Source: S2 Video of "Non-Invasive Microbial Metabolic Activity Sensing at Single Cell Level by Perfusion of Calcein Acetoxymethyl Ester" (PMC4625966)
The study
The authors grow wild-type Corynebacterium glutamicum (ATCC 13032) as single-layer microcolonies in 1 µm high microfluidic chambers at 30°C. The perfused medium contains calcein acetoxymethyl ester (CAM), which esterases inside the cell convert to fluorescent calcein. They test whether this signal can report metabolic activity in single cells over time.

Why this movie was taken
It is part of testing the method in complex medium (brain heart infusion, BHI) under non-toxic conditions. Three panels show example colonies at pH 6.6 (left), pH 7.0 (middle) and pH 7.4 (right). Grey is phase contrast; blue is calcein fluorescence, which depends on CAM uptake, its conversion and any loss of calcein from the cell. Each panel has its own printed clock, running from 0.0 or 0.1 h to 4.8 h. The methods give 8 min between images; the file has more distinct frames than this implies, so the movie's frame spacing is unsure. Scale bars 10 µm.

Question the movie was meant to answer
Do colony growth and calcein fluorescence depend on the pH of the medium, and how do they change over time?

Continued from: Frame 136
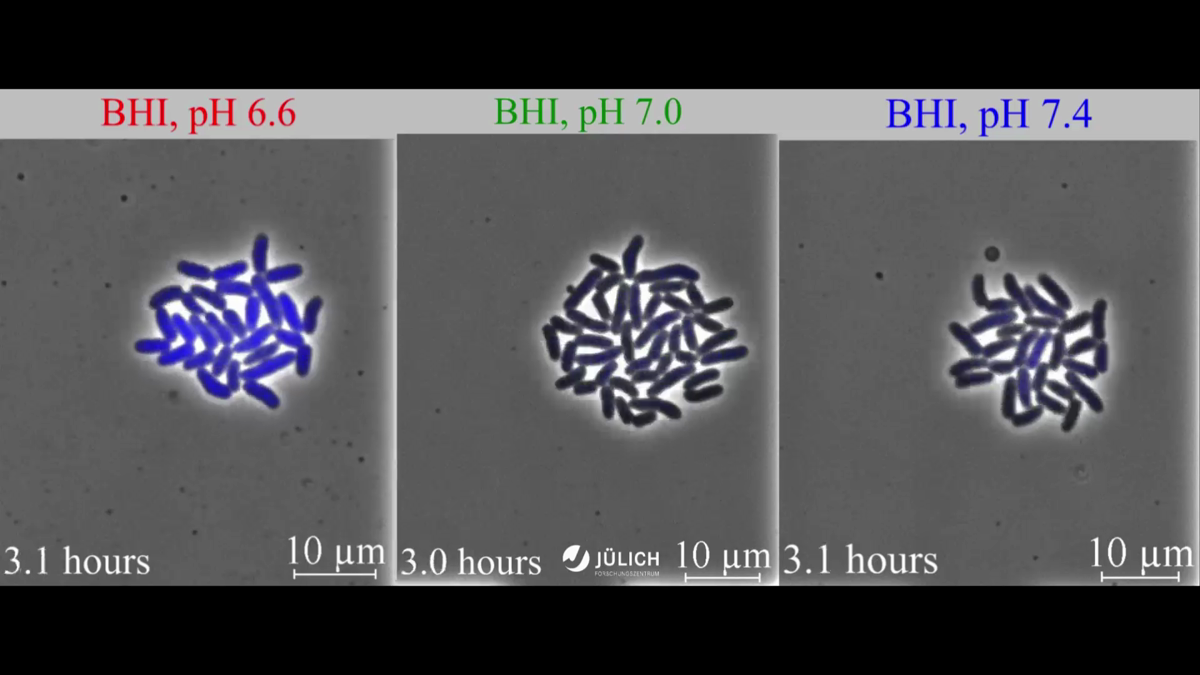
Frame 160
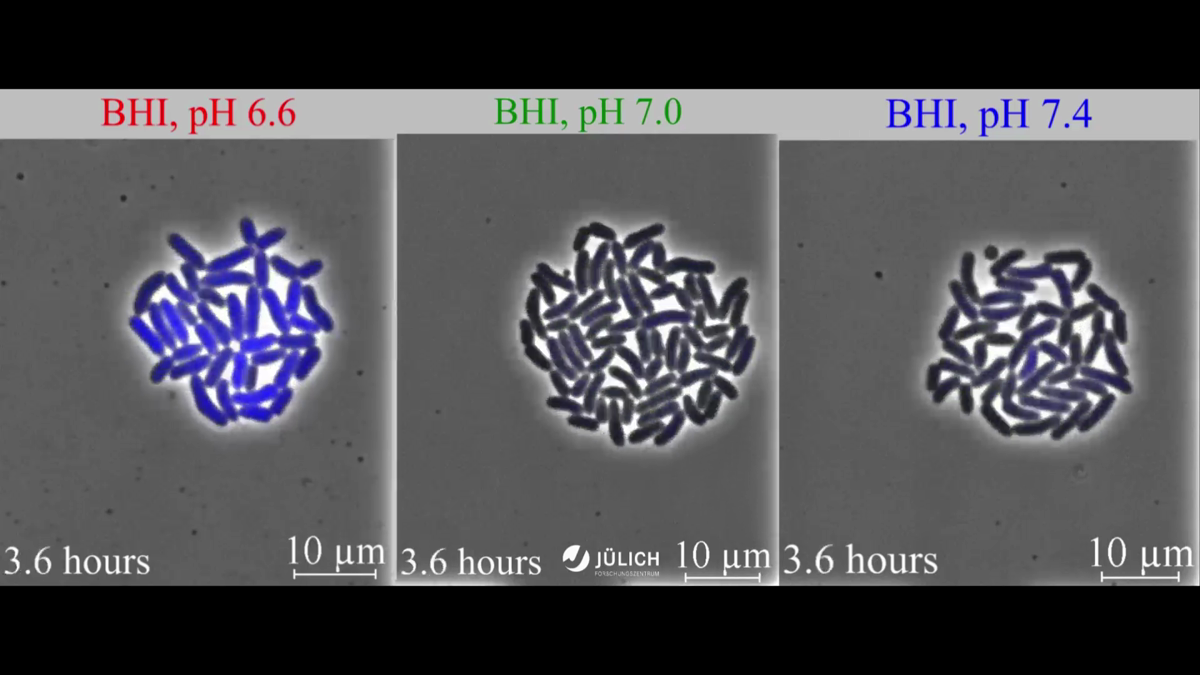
All three colonies keep dividing, but the pH 6.6 colony now more clearly lags. It rises from about 29 to 40 cells, with several outer rods snapping late, at the lower edge by 3.5 h and at the top by 3.6 h. The pH 7.0 colony reaches roughly 60 and the pH 7.4 colony about 45, where a burst around 3.5 to 3.6 h swings daughters apart and opens gaps. In cell area, which allows for the long pH 7.0 founders, growth is about 9-fold at pH 6.6, 15-fold at pH 7.0 and 19-fold at pH 7.4, although single colonies still limit the comparison.

Most pH 6.6 cells stay bright after roughly three doublings, and the colony even brightens slightly between 2.9 and 3.3 h, so CAM cleavage is probably still replenishing calcein.

The dim interior cell among bright neighbours is the short daughter born at 1.8 h. It has stayed dim ever since while growing to full length, and it divides by 3.3 h, about 1.5 h after its birth, as expected if a cell born small needs longer to reach division size. One of its daughters then brightens while the other stays dim. Position at the edge or stray light cannot explain that; a difference in supply, conversion or export that persists in one lineage, and can still diverge between sisters, could.

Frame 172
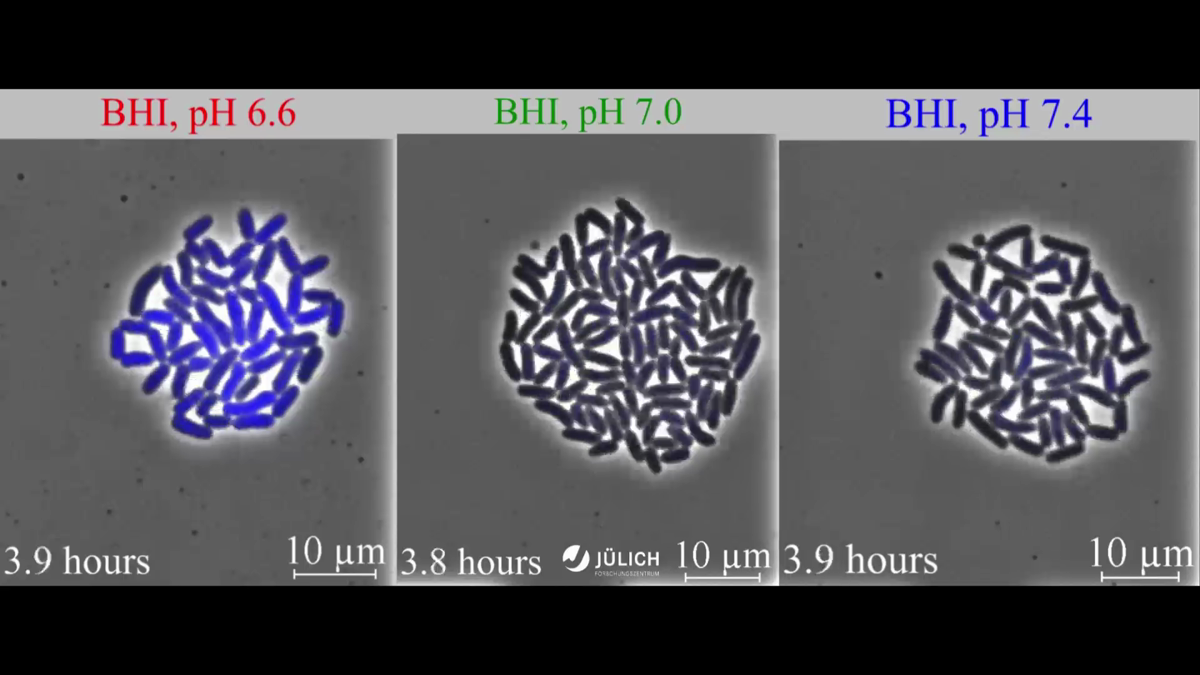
A tight cluster in the pH 6.6 colony divides almost together: three parallel rods at the left edge all snap by 3.7 h, and their six daughters swing out into an open polygon. The long rods at the upper left, right edge and lower left also fold by then, and two long rods near the top follow by 3.9 h. Such side-by-side synchrony again suggests close kin, and the released wall strain seems to open gaps faster than growth could. The colony reaches roughly 50 cells. The pH 7.0 and 7.4 colonies also divide and expand, with pH 7.0 still largest.

Calcein at pH 6.6 remains uneven. The long curved rod at the upper left and another at the lower right edge darken without dividing, yet the newly exposed left-edge daughters stay bright. Edge position alone therefore does not set calcein level. The dim interior cell lengthens slightly but remains dim as its neighbours shift, so it is probably still growing, with a persistent difference in calcein supply or retention.

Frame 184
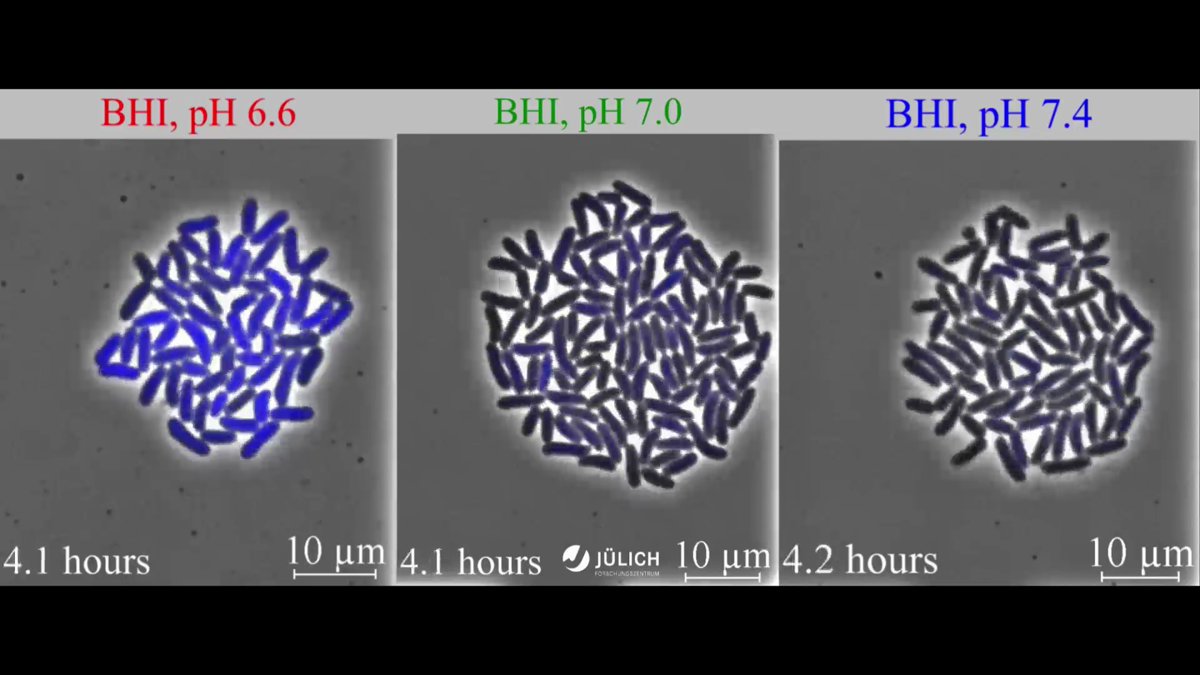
The pH 7.0 colony regains calcein between 3.8 and 4.0 h. Its typical cell signal rises by about half within one image, mostly in the interior, and one cell toward the left edge and one in the upper right interior become clearly brighter than their neighbours and stay so at 4.1 h. The pH 6.6 and 7.4 colonies show no such rise. Growth and division cannot raise dye concentration, so CAM entry plus cleavage must have outpaced loss, unless illumination or detection changed for that chamber alone. Many cells rise together, which points to something they share, such as CAM delivery; the two brightest cells need something of their own as well, perhaps a temporary drop in calcein export or a leakier envelope. Higher metabolic activity is only one possibility.

Division continues in every colony. At pH 7.0, three parallel rods at the right edge snap almost together by 4.0 h, and their outer daughters fan outward. At pH 6.6, the darkened curved rod at the upper left divides by 4.1 h, so it was still cycling, as the earlier dim cell was. Outer rods at pH 7.4 snap mostly by 4.2 h, splaying their daughters. The pH 6.6 colony remains brightest and smallest.

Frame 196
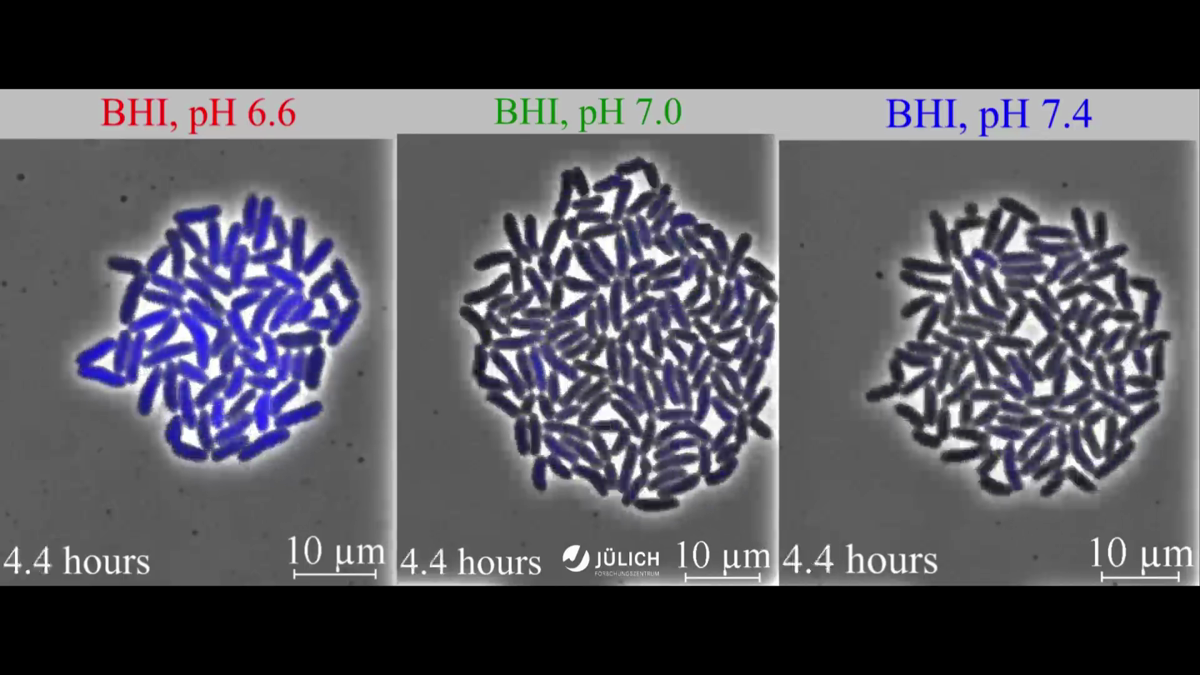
The pH 7.4 colony goes through a dense round of division. By 4.3 h several parallel rods at its left edge have snapped, their daughters swinging out into an open box, and rods at the right edge fold. By 4.4 h many interior rods have split too, loosening the packing and pushing the edge outward. The pH 7.0 colony also divides and spreads, now running out of view on its right, so any count there is a minimum. At pH 6.6 divisions are fewer: a rod just behind the top edge snaps, and its outer daughter pushes an edge cell round until it lies parallel to its neighbour, while the darkened upper-left cells swing outward.

Left-edge pH 7.4 cells divide while almost devoid of calcein, whereas a few interior cells keep slightly more, so retention or supply probably still varies without gating division. At pH 6.6 low calcein looks different: two dim rods lying end to side at the right edge stay undivided through a period in which their neighbours divide. One has remained about 5 µm long since about 3.6 h, and the other lengthens only slowly. Unlike the earlier dim cells, these have probably slowed or arrested. The colony as a whole remains brightest.

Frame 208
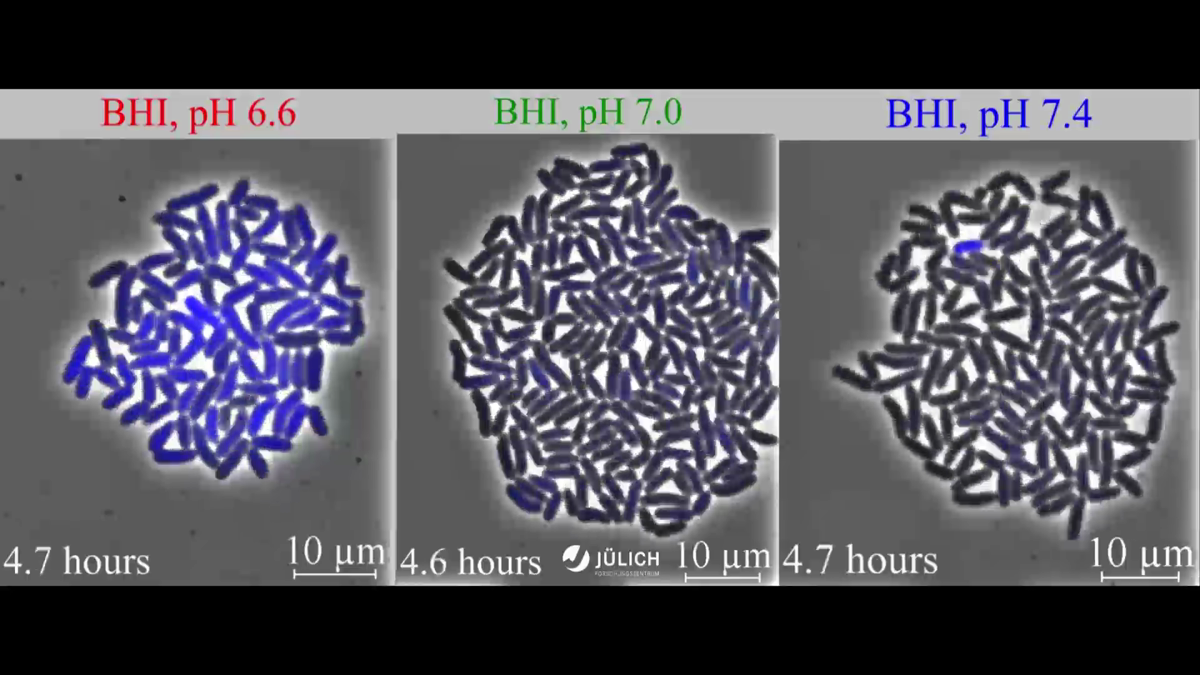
One cell at pH 7.4 abruptly accumulates calcein while its kin stay nearly dark. This short rod near the upper left edge was only slightly brighter than its neighbours at 4.4 h; by 4.6 h it stands out sharply, and at 4.7 h it is still bright as neighbouring divisions rotate it. Because it sits in the same medium, CAM supply outside the cells cannot explain the contrast. Calcein export may have failed, or its envelope may have become leakier to CAM while still retaining calcein. The cell barely lengthens and does not divide, so stress or arrest is possible, but two images cannot establish either. Here, high calcein need not mean high metabolic activity.

The other cells keep multiplying. At pH 6.6 many rods split, including those of the protruding left-edge group by 4.7 h, so the sparse divisions I noted there at 4.4 h were a lull between rounds. The pH 7.0 and 7.4 colonies also divide and widen, both remaining larger than pH 6.6.

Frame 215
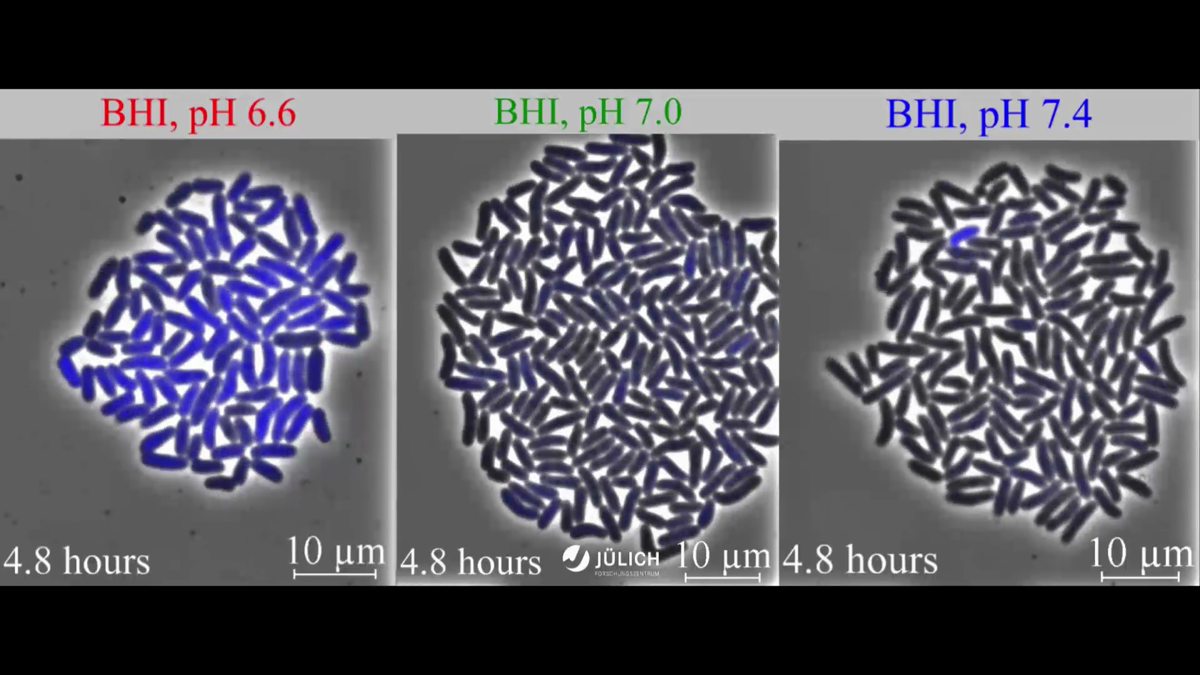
All three colonies are still dividing and spreading at the end of the recording, with no sign that crowding or nutrient supply has halted growth. Within one imaging step, several interior pH 7.4 rods snap and their daughters swing into gaps that earlier divisions had opened. The pH 7.0 colony pushes past the top of the view as well as its right side. At pH 6.6, rods divide along the upper and lower edges, and the left-edge group swings outward.

The calcein-filled pH 7.4 cell stays bright and undivided as its neighbours rotate it, so its accumulation has lasted across three images. It lengthens little, if at all, which keeps arrest possible but unproven. At pH 6.6 the two dim rods at the right edge are still undivided after more than 1.5 h, well over the colony's doubling time, so slow growth accompanies low calcein in one colony and high calcein in another.

The pH 6.6 colony remains smallest and brightest. Its cell area doubled about every 1.0 to 1.2 h over the first 3.7 h, against 0.8 to 1.0 h at pH 7.0 and 7.4. Slower growth may contribute to its brightness, but persistent differences in CAM supply, cleavage or calcein export probably matter more. With one colony per pH, these causes cannot be separated, and nearly dark, dividing cells show that calcein alone does not report growth.

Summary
*Corynebacterium glutamicum* grows by elongating as rods, then dividing by an abrupt snap that leaves daughters in a V. Calcein level reflects CAM entry and cleavage against loss and growth dilution. All cells were loaded at the first frame, brightest at pH 6.6. From 0 to 0.6 h calcein fell at pH 7.0 and 7.4, at pH 7.4 about as much as growth dilution predicts, and by 1.6 h most pH 7.4 cells were dim yet dividing. Some drops came in the image of a snap, and some cells regained calcein: several at pH 7.4 by 1.3 h, one at pH 6.6 by 1.5 h and one at pH 7.0 by 2.0 h. Divisions recurred about every 0.6 to 0.8 h at pH 7.0 and 7.4, initially in near-synchronous bursts. The pH 6.6 colony grew more slowly from the first hour and dimmed gradually and unevenly, but stayed brightest. Dim and bright cells both divided, though two dim rods at pH 6.6 stalled. Snaps repeatedly turned parallel rods into open polygons, so the colonies spread partly by rearrangement. The pH 7.0 colony brightened by about half at 3.8 to 4.0 h, and one pH 7.4 cell filled with calcein at 4.4 to 4.6 h. All colonies were still growing at 4.8 h.

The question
Partly answered. Calcein differs clearly: pH 6.6 is brightest in every frame, and pH 7.0 and 7.4 are dim by 1.6 h and mostly stay so. At pH 7.0 the colony's total calcein changed little until about 3.8 h while its cell area rose more than tenfold, so much of that fading is dilution with little net production; at pH 6.6 the total rose several-fold, so production continued. Growth also differs: cell area doubled about every 1.0 to 1.2 h at pH 6.6 and 0.8 to 1.0 h at pH 7.0 and 7.4. Founder size does not explain this, since the four pH 6.6 founders and the two long pH 7.0 founders had equal area and the pH 7.4 pair had least. In minimal medium this species also grows best at pH 7.0 to 7.4 [PMC8517191]. With one colony per pH, unequal starting loads and possible display saturation, the movie cannot prove a pH effect or separate uptake, cleavage, export and dilution.

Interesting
First, one pH 7.4 cell fills with calcein at 4.4 to 4.6 h and stays undivided to 4.8 h (see 4.8 h). Failed export or a leakier envelope, perhaps with arrest, could explain it. In antibiotic-treated *C. glutamicum*, tolerant cells with reduced metabolism were intensely fluorescent with violet calcein ester, and ordinary viable cells only moderately so [PMC5007472]. The brightening is certain, the cause unknown. Longer tracking with propidium iodide and calcein-efflux measurements would test this.

Second, close relatives at pH 6.6 diverge in calcein. At 1.8 h one rod divides into a long bright cell and a short dim one, which stays dim until it divides by 3.3 h, when one of its daughters brightens. Sisters may inherit or acquire different export or esterase activity after septation. I am fairly sure of the divergence. Low calcein has no single meaning: some dim cells divide on time, while two at the right edge barely grow from 3.6 h to 4.8 h. Unsaturated lineage imaging with exporter mutants would test it.

Third, side-by-side rods often snap together, as at pH 6.6 near 3.7 h. Shared ancestry is likeliest, but one snap might mechanically trigger another. My confidence is low. Imaging every few seconds with a septum marker, comparing equally related touching and separated cells, could distinguish them.

